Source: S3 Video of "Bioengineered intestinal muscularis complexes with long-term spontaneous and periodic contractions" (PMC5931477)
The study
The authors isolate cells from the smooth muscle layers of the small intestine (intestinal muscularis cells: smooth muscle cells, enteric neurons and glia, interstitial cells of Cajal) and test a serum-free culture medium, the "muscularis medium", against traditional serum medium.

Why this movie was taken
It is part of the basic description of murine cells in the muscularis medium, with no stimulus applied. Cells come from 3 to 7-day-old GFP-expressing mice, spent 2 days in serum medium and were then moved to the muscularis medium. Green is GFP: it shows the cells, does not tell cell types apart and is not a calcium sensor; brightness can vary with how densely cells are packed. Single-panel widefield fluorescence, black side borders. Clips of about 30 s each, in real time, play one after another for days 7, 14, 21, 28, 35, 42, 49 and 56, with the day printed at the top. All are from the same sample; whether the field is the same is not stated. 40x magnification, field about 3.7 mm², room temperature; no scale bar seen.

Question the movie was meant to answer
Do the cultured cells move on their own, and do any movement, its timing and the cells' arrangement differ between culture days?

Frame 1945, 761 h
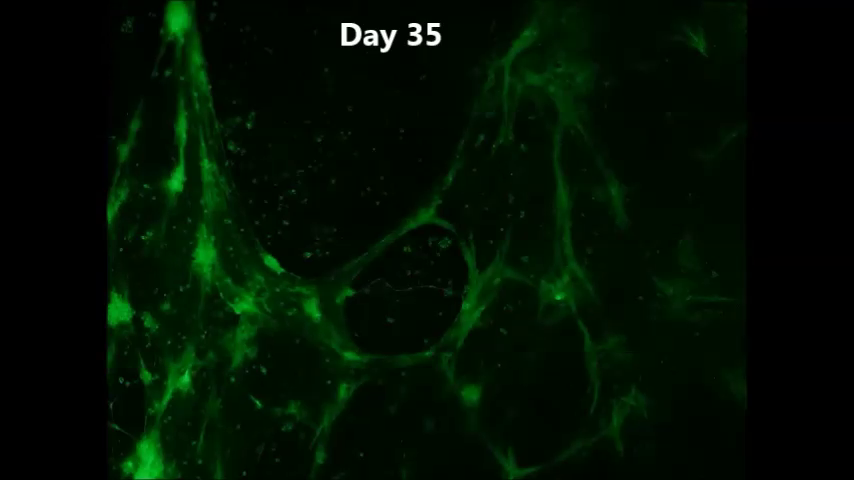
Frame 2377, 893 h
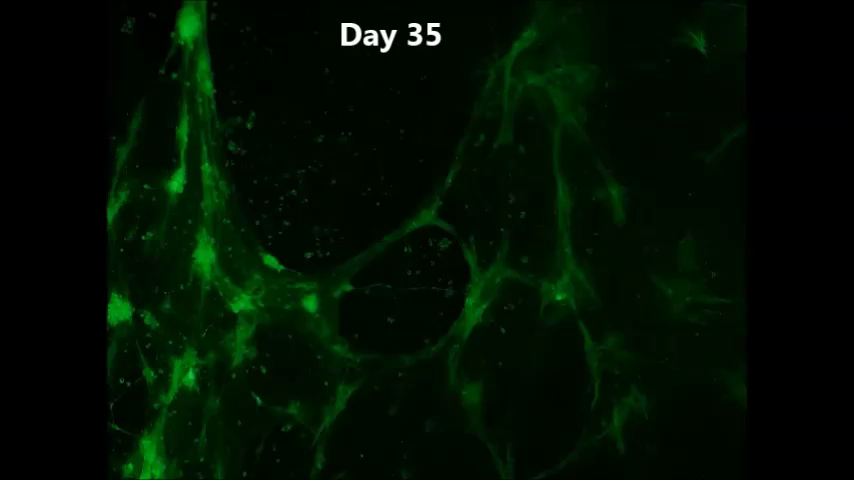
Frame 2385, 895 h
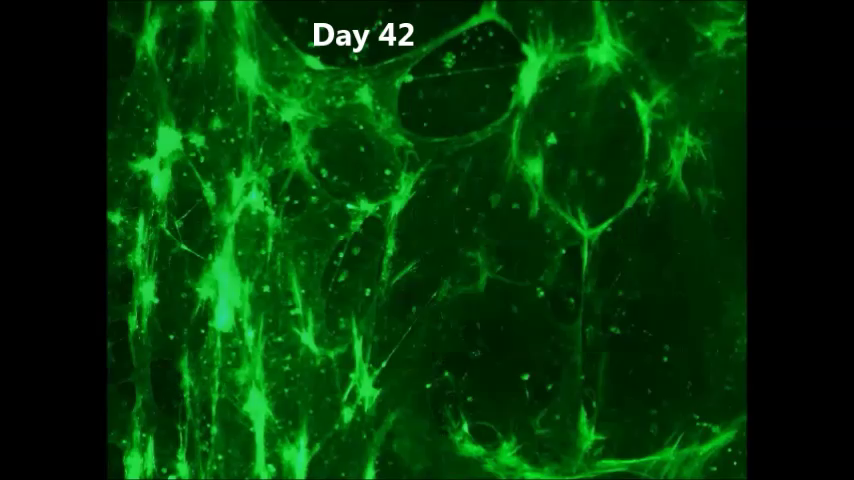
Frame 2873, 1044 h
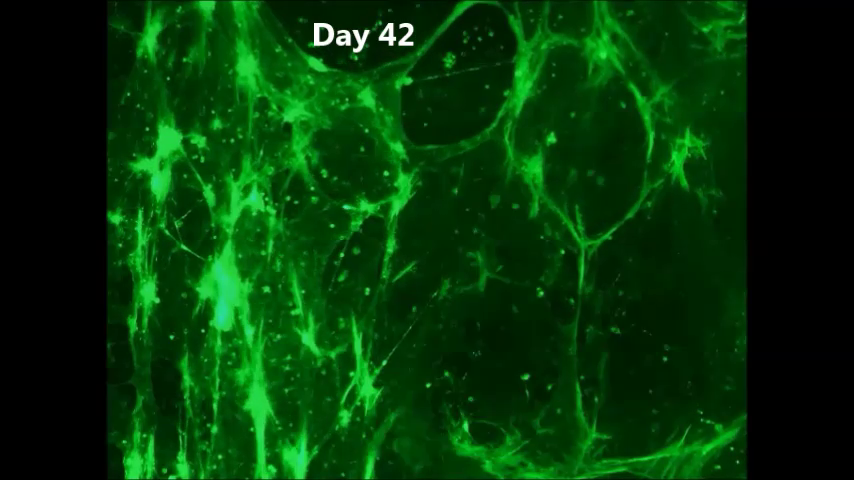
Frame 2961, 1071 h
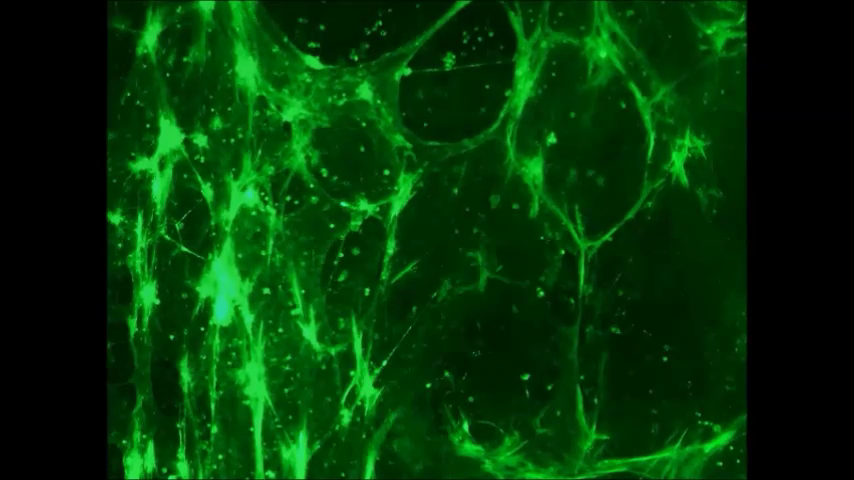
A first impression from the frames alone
Two muscle groups pull the same opening largely in turn, and the pattern recurs over three weeks. Seen: at days 35, 49 and 56 the far cluster tends to gather while the pair relaxes, and the filament between them straightens, then buckles when the pair contracts. At day 35 trunk activity alone fills the first 5-6 s, and later trunk contractions fall between those of the pair. Established: smooth muscle responds to stretch, and contracting muscle needs something outside it to re-extend it. Inference: each side may lengthen the other, and stretch could trigger or reset the opposite group, forming a two-unit oscillator. Two independent rhythms of similar period could alternate for a while by chance.

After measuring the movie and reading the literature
Two gut-muscle groups take turns on day 56
In one mouse gut-muscle culture, a contracting group on one side of a hole followed the group on the other side in 6 of 6 measured cycles on day 56, but skipped 2 of 6 cycles on day 49 and kept no fixed order on day 35, and the 30-second clips cannot separate a real link from two similar rhythms.

In this culture of mouse gut-muscle cells, a cell-free opening has a fibrous contracting cluster on its left and two star-shaped clusters on its right, with a thin filament across. The first reader proposed that the sides contract in turn over three weeks because each stretches, and may trigger, the other.

What fails comes first. A mutual trigger needs one side's pull to predict the other's contraction, and needs each beat to shift the next. On day 49, wall displacement before four left contractions (0.6-4.9 pixels) overlaps that before two failures (2.7, 3.0), and right-side intervals are the same with or without a left contraction between them. On day 56, changes in the two sides' intervals do not follow each other (correlation -0.58, five intervals). Cutting the rim, the decisive test, cannot be done on a movie.

The turn-taking itself is partly there. Contraction is plain by eye, and the same measurement gives almost nothing in the serum movie. On day 35 the right pair is silent for five seconds while the left is active, as claimed, but the sides then coincide once and phases scatter (R = 0.26). Day 42 has one clear left event. On day 49, 4 of 4 left contractions, one weak, follow a right one by 1.6-2.5 s, but 2 of 6 right contractions are unanswered. On day 56 the left answers in 6 of 6 cycles, about a third of a cycle later. The filament mainly gauges the left cluster (4 of 4 clips); it shortens clearly with the right pair only on day 56.

Is day 56 a link or two similar clocks? If natural periods range over 3-6 s, chance gives such phase-holding with p = 0.005-0.028; if they range over 4.0-4.4 s, up to 0.22. One cluster in the field drifts freely, but three of five others also hold a phase with the pair, so this pair is not special. I put weak coupling at about 45% and unlinked similar rhythms at about 40%.

Weak coupling would be ordinary: a published gut pacemaker model gives antiphase and then dropped waves as coupling falls. Direct conduction at my estimate from Fig 4E seems too fast. An independent culture in S2 has a node and star alternating in 8 of 9 cycles, with passive recoil not excluded.

The paper reports coordinated contraction, possible gap junctions and sequential calcium rises; Fig 1 and S4 Fig plot periods, not phases between clusters. New is only this one pair's change from unlocked to phase-holding, in one sample with about 30 s per day.

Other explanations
(1) Independent rhythms of nearly equal period, about 40%. FOR: no tracking (above); p 0.04-0.22 for natural periods of 4.0-4.4 s; field clusters cluster near 3.7-5 s and Fig 1B day 56 periods pile up at 3-6 s; several clusters could have been paired. AGAINST: similar phase on days 49 and 56; p 0.005-0.028 for 3-6 s.
(2) The reader's stretch-triggered two-unit oscillator, about 10%. FOR: P contraction drags the left wall (left end x against P, r = 0.44-0.72, 4 of 4 clips). AGAINST: on day 49 wall displacement before the four L events was 4.4, 0.6, 2.9, 4.9 px and before the two failures 2.7 and 3.0 px, so overlapping, and one strong L event had almost no preceding pull; P intervals are alike with L (4.7, 4.3, 4.5 s) and without (4.5, 4.1 s), so L does not visibly reset P; no locking on day 35, where pull is larger. Whether L lengthens P was not measured.
(3) Simple fixed-delay conduction at the speed I estimate from Fig 4E: would take about 0.4-0.6 s over 0.8 mm, against 1.3-2.5 s seen; unlikely unless the path is long or slow (slow conduction is counted in the best explanation). Spot spacing in Fig 4E is my estimate.
(4) Passive recoil, about 5% for the day 56 signal: rejected for the all-or-none day 49 events; on day 56 gathering is visible, but its flow signal is small and differs in timing from brightness.
(5) Imaging artefact: rejected (cuts, drift, serum control).

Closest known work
Nearest opened: PMC4740389 (passages), weakly coupled pacemaker-oscillator model of mouse small intestine. Same: antiphase at 20% coupling and wave drops at 17.5%, like near-alternation with skipped beats. Differs: a model compared with intact gut, not culture. Source PMC5931477 (opened): coordinated contraction and ordered calcium spread, no alternation. What is left as new: one culture pair, unlocked on day 35 and phase-holding on day 56. 
Abstract only, not opened: PMC12373395 (chick gut contractile organoid; periodic contraction, pacemaker-muscle coordination); PMC7494877 (desynchronisation and dislocations at low coupling in small intestine); PMC5797104 (heart cells entrained by a mechanical probe, analogue of the stretch idea).

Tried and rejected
Tests that went against the link: day 56 tracking (-0.58), narrow-period surrogates (p to 0.22), other clusters also holding phase. My earlier p = 0.008 used only one assumed period range and is replaced by the ranges given. Large-box divergence and PCA mix shortening with passive stretch. Interval-shuffle surrogates are uninformative for regular trains (p 0.45-0.49). Fourier phase map too sparse. TV-L1 flow did not finish. S4 flow too noisy. Searches found no alternating clusters in such cultures.

